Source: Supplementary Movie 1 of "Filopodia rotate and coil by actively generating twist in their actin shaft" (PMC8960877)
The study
Filopodia are thin, actin-rich protrusions, 100 to 300 nm in diameter, with which cells contact their surroundings. The authors use confocal imaging, optical tweezers and physical modelling to study how filopodia and the bundled actin inside them (the "actin shaft") behave in several cell types, on glass, in collagen gels, or held by a trapped bead.

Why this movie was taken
It is part of the basic description of free filopodia, with no bead, trap or collagen. It shows a live HEK293T cell (human embryonic kidney line) grown on glass, with no drug or gene silencing mentioned. The cell expresses EGFP Lifeact-7, which labels filamentous actin (shown in cyan). Single panel, confocal; the matching figure uses projections of Z-stacks, but whether every movie frame is a projection is not stated. The movie spans 400 s in 94 frames, so about 4 s per frame if evenly spaced; no clock is printed. Scale bar 5 µm.

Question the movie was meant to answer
How do the free filopodia of a cell on glass behave over several minutes?

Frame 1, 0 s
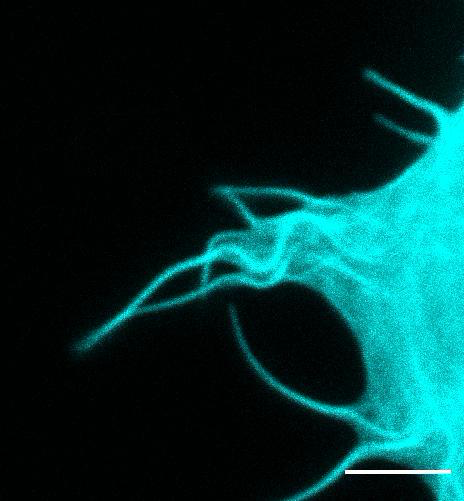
This HEK293T cell probes its surroundings with filopodia, membrane tubes held out by a shaft of bundled, parallel actin filaments. In filopodia generally, formins and Ena/VASP add actin at the tip, fascin crosslinks the bundle, and retrograde flow with myosin pulls it toward the cell; length reflects the balance between them. Membrane tension also compresses the shaft, and motors at its base could bend or twist it. With no bead or matrix attached, the movie asks what this machinery does on its own. Lifeact reports filamentous actin, not membrane, tip proteins or motors.

The cell already carries several filopodia, from about 3 to over 10 µm long. The two short upper ones are nearly straight, while the one below the central protrusion arcs through a smooth curve, so its shaft is bent but apparently continuous. In the central protrusion, thick bundles fold into a sharp S near their base, then run outward and join into one shaft near the tip, suggesting that filopodia have zippered together or crossed. Bright bundles continue into the actin-rich lamella, so the shafts are probably rooted in the cortical network, where forces could reach them. The S-bend could be compressive buckling, twisting or restraint by adhesions; a single frame cannot separate these.

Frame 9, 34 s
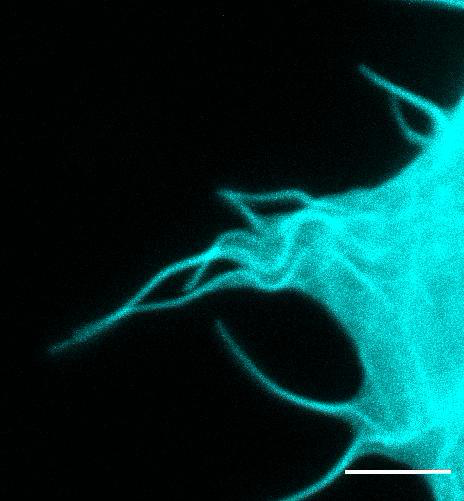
The filopodia both grow and bend, largely independently of one another. The long joined filopodium lengthens by about 1 µm, mostly after 17 s at roughly 0.05 µm/s, a pace compatible with tip polymerization outrunning retrograde flow; neuronal growth-cone filopodia extend at about 0.07 µm/s (PMC5626553). Its new end is thin and dim, so perhaps only one of the paired shafts is growing past the other; a tip settling into focus could add to the apparent gain.

Between 4 and 13 s the smaller upper filopodium curls until its tip meets its neighbour's shaft, then stays there, which suggests contact or adhesion, though overlap in projection is possible. The arced filopodium holds its shape until 26 s. Within the next 4 s its outer part swings almost 1 µm away from the central protrusion (about 0.2 µm/s) and straightens, as if elastic bending were suddenly released or its base turned. The thin side branch swings more gradually. From 13 s another shaft, rooted beyond the field, also swings into view above the upper pair.

The S-bend persists with slightly softened curves, so it is not a brief fluctuation. These sideways motions fit torque or bending forces, but no axial rotation is resolved.

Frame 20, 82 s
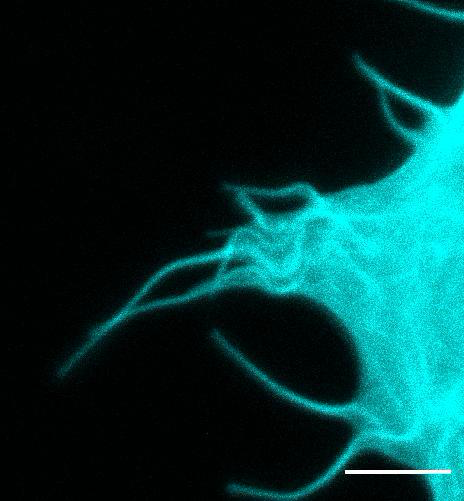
The filopodia now mainly swing and bend rather than grow. The long joined filopodium stops its clear elongation; its end bends sideways by a little over 1 µm while the point where its shafts join barely moves, so actin addition and retrograde flow may be nearly balanced there.

The lower filopodium, previously cut off by the field edge, sweeps its outer part into view by about 65 s and is revealed as a strongly curved shaft. Its neighbour, the arced filopodium, moves only slightly, which argues for locally generated forces. The filopodium rooted beyond the field keeps swinging slowly toward the upper pair.

The outer fold in the central protrusion shifts toward the cell by about 0.6 µm, roughly 0.01 µm/s, and the inner bend sharpens into a V. Retrograde flow carrying a buckle inward would fit, though base rotation could too. The lamella beside the upper pair meanwhile edges outward by about 0.4 µm, so the whole margin is not being pulled in. The side branch crosses the lower shaft by 52 s, then its tip draws back to it by 82 s. A faint thin filopodium also appears beside the fold, either newly grown, entering focus or uncovered as the fold recedes. The small upper pair stays together while moving, supporting real contact.

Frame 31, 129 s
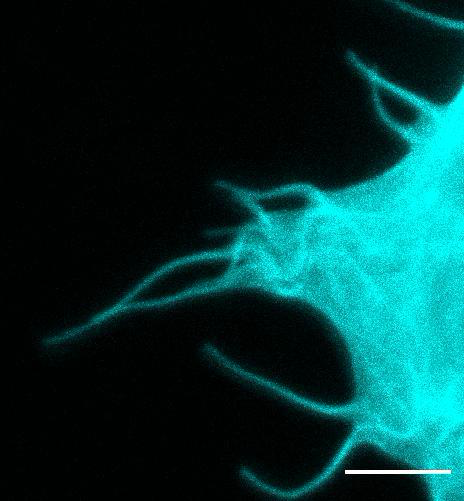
The filopodia keep bending with little net growth, and some of these bends now reverse, so the shafts are not simply being pulled progressively toward the cell. The lower filopodium curls into a hook by 103–112 s, its tip moving about 2 µm, then partly opens again by 129 s. Repeated torque or compression loading and releasing an elastic actin bundle could do this, as could a curved shaft rotating in and out of the imaging plane. The long joined filopodium swings quickly by 90 s, pauses, then swings again after 120 s, bending beyond its nearly stationary junction. The arced filopodium moves mainly between 99 and 112 s. Such different timing argues against drift or fluid flow.

The smaller upper filopodium pokes past its neighbour at 90–103 s, then draws back, so the contact I inferred earlier is sliding or mere overlap, not firm adhesion. The side branch likewise crosses the lower shaft and withdraws. The S-bend persists, perhaps held by its rooted base.

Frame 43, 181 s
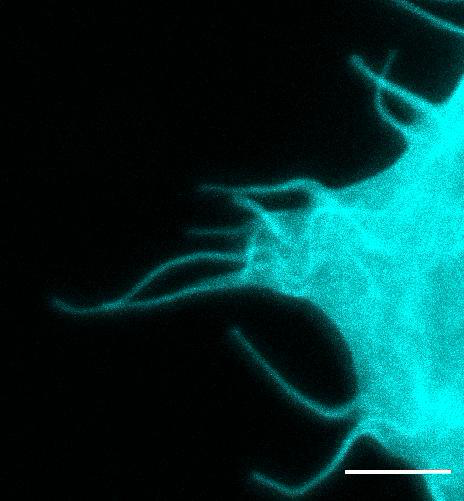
The filopodia keep bending, but their curvature shifts along the shafts and net length changes are small. The long joined filopodium changes most: its outer end swings about 2 µm toward the upper filopodia, turning a straight end into an upward hook while the junction stays nearly fixed. The arced filopodium moves early, pauses from about 138 to 163 s, then swings toward the central protrusion, its bend tightening near its root. The lower filopodium's rounded hook sharpens into an angle, as a locally buckled bundle might. Torque or compression from each base could drive these motions, but rotation is still not resolved.

The smaller upper filopodium passes its neighbour by 138 s and stays about 1.5 µm beyond it, so the neighbour is no barrier. The faint filopodium gains nearly 1 µm, mostly after 163 s, suggesting local tip polymerization or movement into focus. The V-bend fades by 181 s, through unbending or loss of focus, while the outer fold shifts another 0.5 µm toward the cell, compatible with retrograde flow.

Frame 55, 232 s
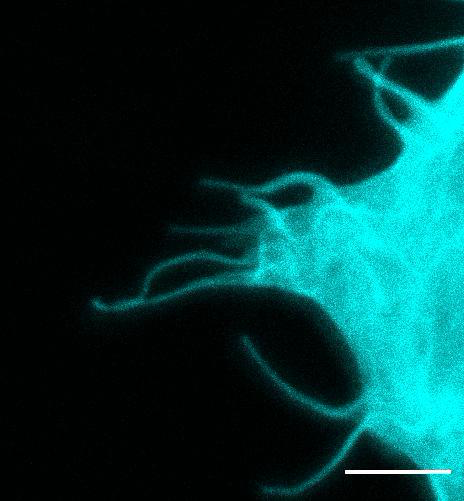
The long joined filopodium now retracts while its bending continues, ending the near-balance of growth and flow seen since 52 s. Its tip comes in by about 2 µm. The junction, nearly fixed until now, moves about 1 µm toward the cell, mostly before 206 s, and the segment beyond it also shortens. Retrograde flow pulling the shafts in faster than actin is added would explain this, though tilt out of focus could exaggerate it. The upper of its two shafts bows more and meets the other at a steeper angle, as a buckling bundle would. Meanwhile the tip straightens, swings away by 206 s, then hooks back by 232 s, so its bending is reversible.

The central protrusion recedes as well: its front margin moves about 0.5 µm cellward and the V-bend is gone by 206 s. The faint filopodium rooted there instead advances its tip by about 0.8 µm, so length is set separately in each filopodium.

The filopodium rooted beyond the field brings its tip into view at 202 s and swings down onto the upper pair, with one fast step of about 0.9 µm between 224 and 228 s (0.2 µm/s). Its shaft stays nearly straight, suggesting pivoting near its base. The lower filopodium's sharp angle relaxes, favouring elastic bending over a permanent break.

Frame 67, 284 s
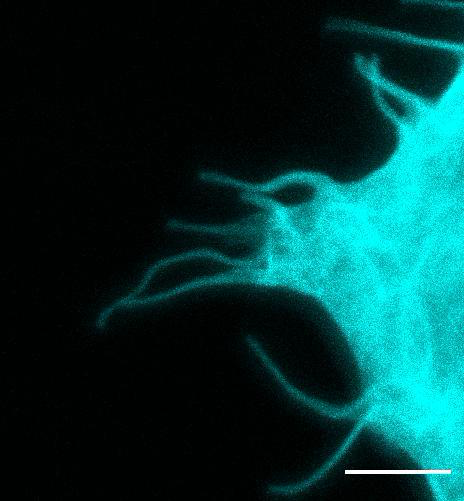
The filopodia mostly bend back and forth, and the long pair's rapid retraction stops. Its end stays hooked until 249 s, reverses its bend by 258 s, swings partly back by 262 s, then bends the new way again from 271 s. At 245 s two ends briefly separate: the hooked end runs on from the lower shaft, while the upper shaft shows a stub of its own about 0.5 µm past the crossing. This suggests two filopodia lying together, although one wound around the other could look the same. After 267 s their meeting point advances about 0.7 µm outward and the bowed upper shaft meets its partner at a shallower angle, through zippering or relaxing compression.

The filopodium rooted beyond the field swings off the upper pair by about 1.5 µm within 9 s, so their overlap was not firm adhesion. It returns partway by 275 s and is away again at 284 s. Its shaft visibly curves during the first swing, so pivoting alone does not explain it; fluctuating torque or bending force near its base could. A second shaft from beyond the field now enters alongside it.

The central protrusion's bright front recedes by roughly another 0.3 µm, and a dim, veil-like actin sheet becomes clear ahead of it around the faint filopodium's root. A thin meshwork may be spreading between the filopodia, or be left behind as the thicker actin withdraws. The faint filopodium stops lengthening.

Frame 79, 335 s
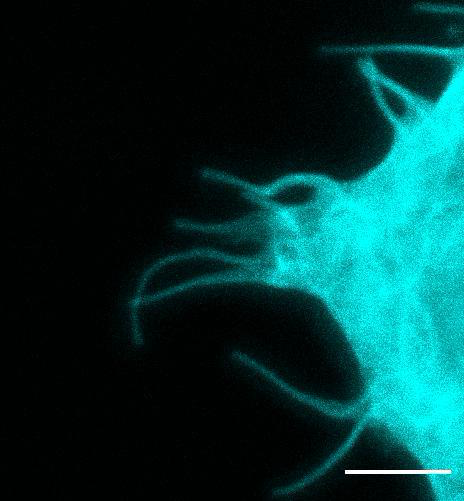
The filopodia alternate slow bending with sudden swings, and the clearest swing shows how the long pair is built. Between 301 and 310 s its outer end flips by almost 2 µm (about 0.2 µm/s), then creeps. The end is now visibly continuous with the bowed upper shaft, which crosses the lower shaft steeply near that shaft's tip. The two are therefore most likely separate filopodia, side by side or reversibly zippered. Since the hooked end ran on from the lower shaft at 245 s, either the lower filopodium has since drawn in while the upper grew past it, or the upper one had been looped around it. A fast flip after slow change suggests stored bending or twist released as contact gave way, though base rotation could also sweep a curved shaft around.

The filopodium rooted beyond the field first drifts away from the upper pair, then swings back by about 1.5 µm in that same interval. The arced filopodium instead moves gradually after 310 s, its outer part shifting almost 1 µm, so general drift is unlikely. The upper pair's forked tips merge into one, through overlap or slight retraction. The arced filopodium keeps its root bend, now with a wedge of actin filling the inner side, and the dim actin sheet between the central filopodia persists.

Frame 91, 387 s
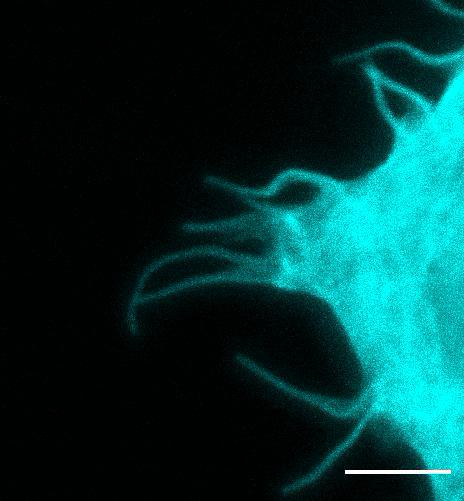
The filopodium rooted beyond the field gives the clearest case yet of a shaft buckling along its length. Nearly straight at 335 s, its outer part first droops until 353 s across the upper pair's tips. A second, opposite bend then appears closer to the cell from about 357 s and deepens, leaving an S-shaped wave. The bend comes first: visible length along the shaft is almost unchanged until 357 s, then falls by about 0.4 µm as the tip comes about 0.65 µm nearer the cell. Bending thus takes up over a third of the approach and retraction, or tilt out of the plane, the rest. Membrane tension at the tip and traction on the actin at the root could compress the shaft this way. Twist injected at the base could instead coil it into a helix, which would also look wavy here. Friction against the upper pair may contribute. The second shaft from beyond the field also swings to a steeper angle at 361–366 s.

The long pair's crossing barely moves, but the hook beyond it curls inward at 348 s and swings back out by about 1 µm by 366 s. Several other tips draw in by 0.3 to 0.5 µm while the lamella edge barely moves, suggesting mild net retraction rather than drift. The filopodium arching from the central protrusion sharpens its root bend, so basal bending is still being reshaped.

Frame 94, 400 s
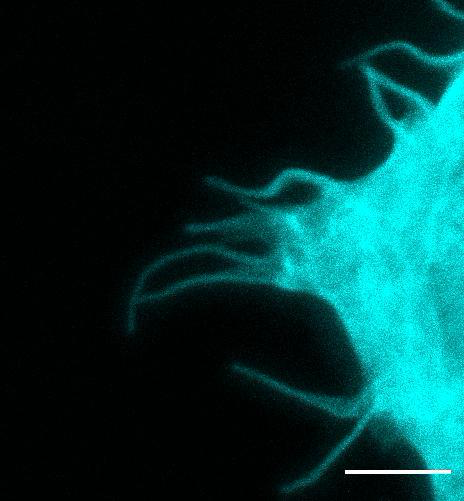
The filopodia are still bending slowly at the end of the movie, with no net growth. The arced filopodium swings steadily, its tip moving about 0.5 µm away from the central protrusion (roughly 0.04 µm/s) while the sharp bend near its root stays put. The outer shaft behaves like a stiff lever turning about that bend, so the driving force probably acts near the base, as torque or a shift in the cortical actin holding the root.

The filopodium rooted beyond the field keeps its S-shaped wave, and its tip dips and draws in by a further 0.4 µm or so. This fits continued compression or coiling, although the tip is dim and may be tilting out of focus. The long pair, lower filopodium and lamella edge barely move.

Over 400 s, then, free filopodia swing, curl and buckle independently and often reversibly, with only intermittent growth and retraction. This suggests that internally generated forces deform their actin shafts, but Lifeact alone cannot separate twist from compression.

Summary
HEK293T filopodia are membrane tubes supported by bundled actin. Tip polymerization and retrograde flow set their length, while membrane tension and cortical forces probably bend or twist the shaft. These mechanisms come from other work, since Lifeact shows only the actin. Throughout the 400 s, neighbouring filopodia moved on separate schedules, often creeping and then jumping at about 0.2 µm/s: the arced filopodium at 26–30 s, the filopodium rooted beyond the field at 224–228 s, and the upper end of the long pair at 301–310 s, which flipped by almost 2 µm. The long pair first lengthened by about 1 µm (to 34 s), then mainly swung, and retracted by about 2 µm from 181 to 232 s while a nearby faint filopodium grew. The lower filopodium curled into a hook by 103–112 s, sharpened by 181 s and relaxed by 232 s, suggesting elastic bending. The filopodium rooted beyond the field was nearly straight at 335 s, then buckled into an S-shaped wave that persisted to 400 s. The cell edge changed too: the central protrusion's bright front receded by 2 to 3 µm, its S-bend vanished by about 206 s, and a dim actin sheet was left between its filopodia, while the lamella beside the upper pair advanced about 1.5 µm.

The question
Free filopodia on glass swing, curl, buckle and partly recover over seconds to minutes, with only intermittent growth and retraction. No bead or matrix is needed for this. The movie answers the descriptive question clearly, but the mechanism only partly. Compare 0, 82 and 232 s for growth, then retraction and hooking, of the long pair; 335 and 400 s for buckling of the filopodium rooted beyond the field; and the whole series for reshaping of the arced filopodium. Independent timing argues against drift. Axial rotation, twist, retrograde flow and tip polymerization are not directly resolved, and some apparent length changes may be movement in depth. This is one cell.

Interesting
The arced and lower filopodia draw together at their roots: just outside the lamella their shafts are about 1.6 µm apart at 82 s and about 1 µm apart at 335 s. The cortex may pull roots sideways, bending the shafts from below. I am fairly confident of the convergence, not its cause. Imaging myosin and actin flow at the roots, with and without blebbistatin, would test this.

Several filopodia touch or cross near a tip, forming closed loops: the long pair does so throughout, and the upper pair at 335–400 s. Weak adhesion could trap bending or twist and later release it. Moderate to low confidence, because projection can mimic contact. A membrane marker, fast volumetric imaging and laser cutting of one partner would help.

The long pair's shafts lose about half to two thirds of their Lifeact signal over the movie and the lower filopodium about half, whereas the filopodium rooted beyond the field is at least as bright at 400 s as at 82 s. Uniform bleaching alone would not give this pattern. The dimming shafts may have lost filaments and become easier to bend, or this side of the cell may have tilted out of focus, so confidence is low. Volumes with a membrane reference, plus phalloidin staining afterwards, would distinguish these.

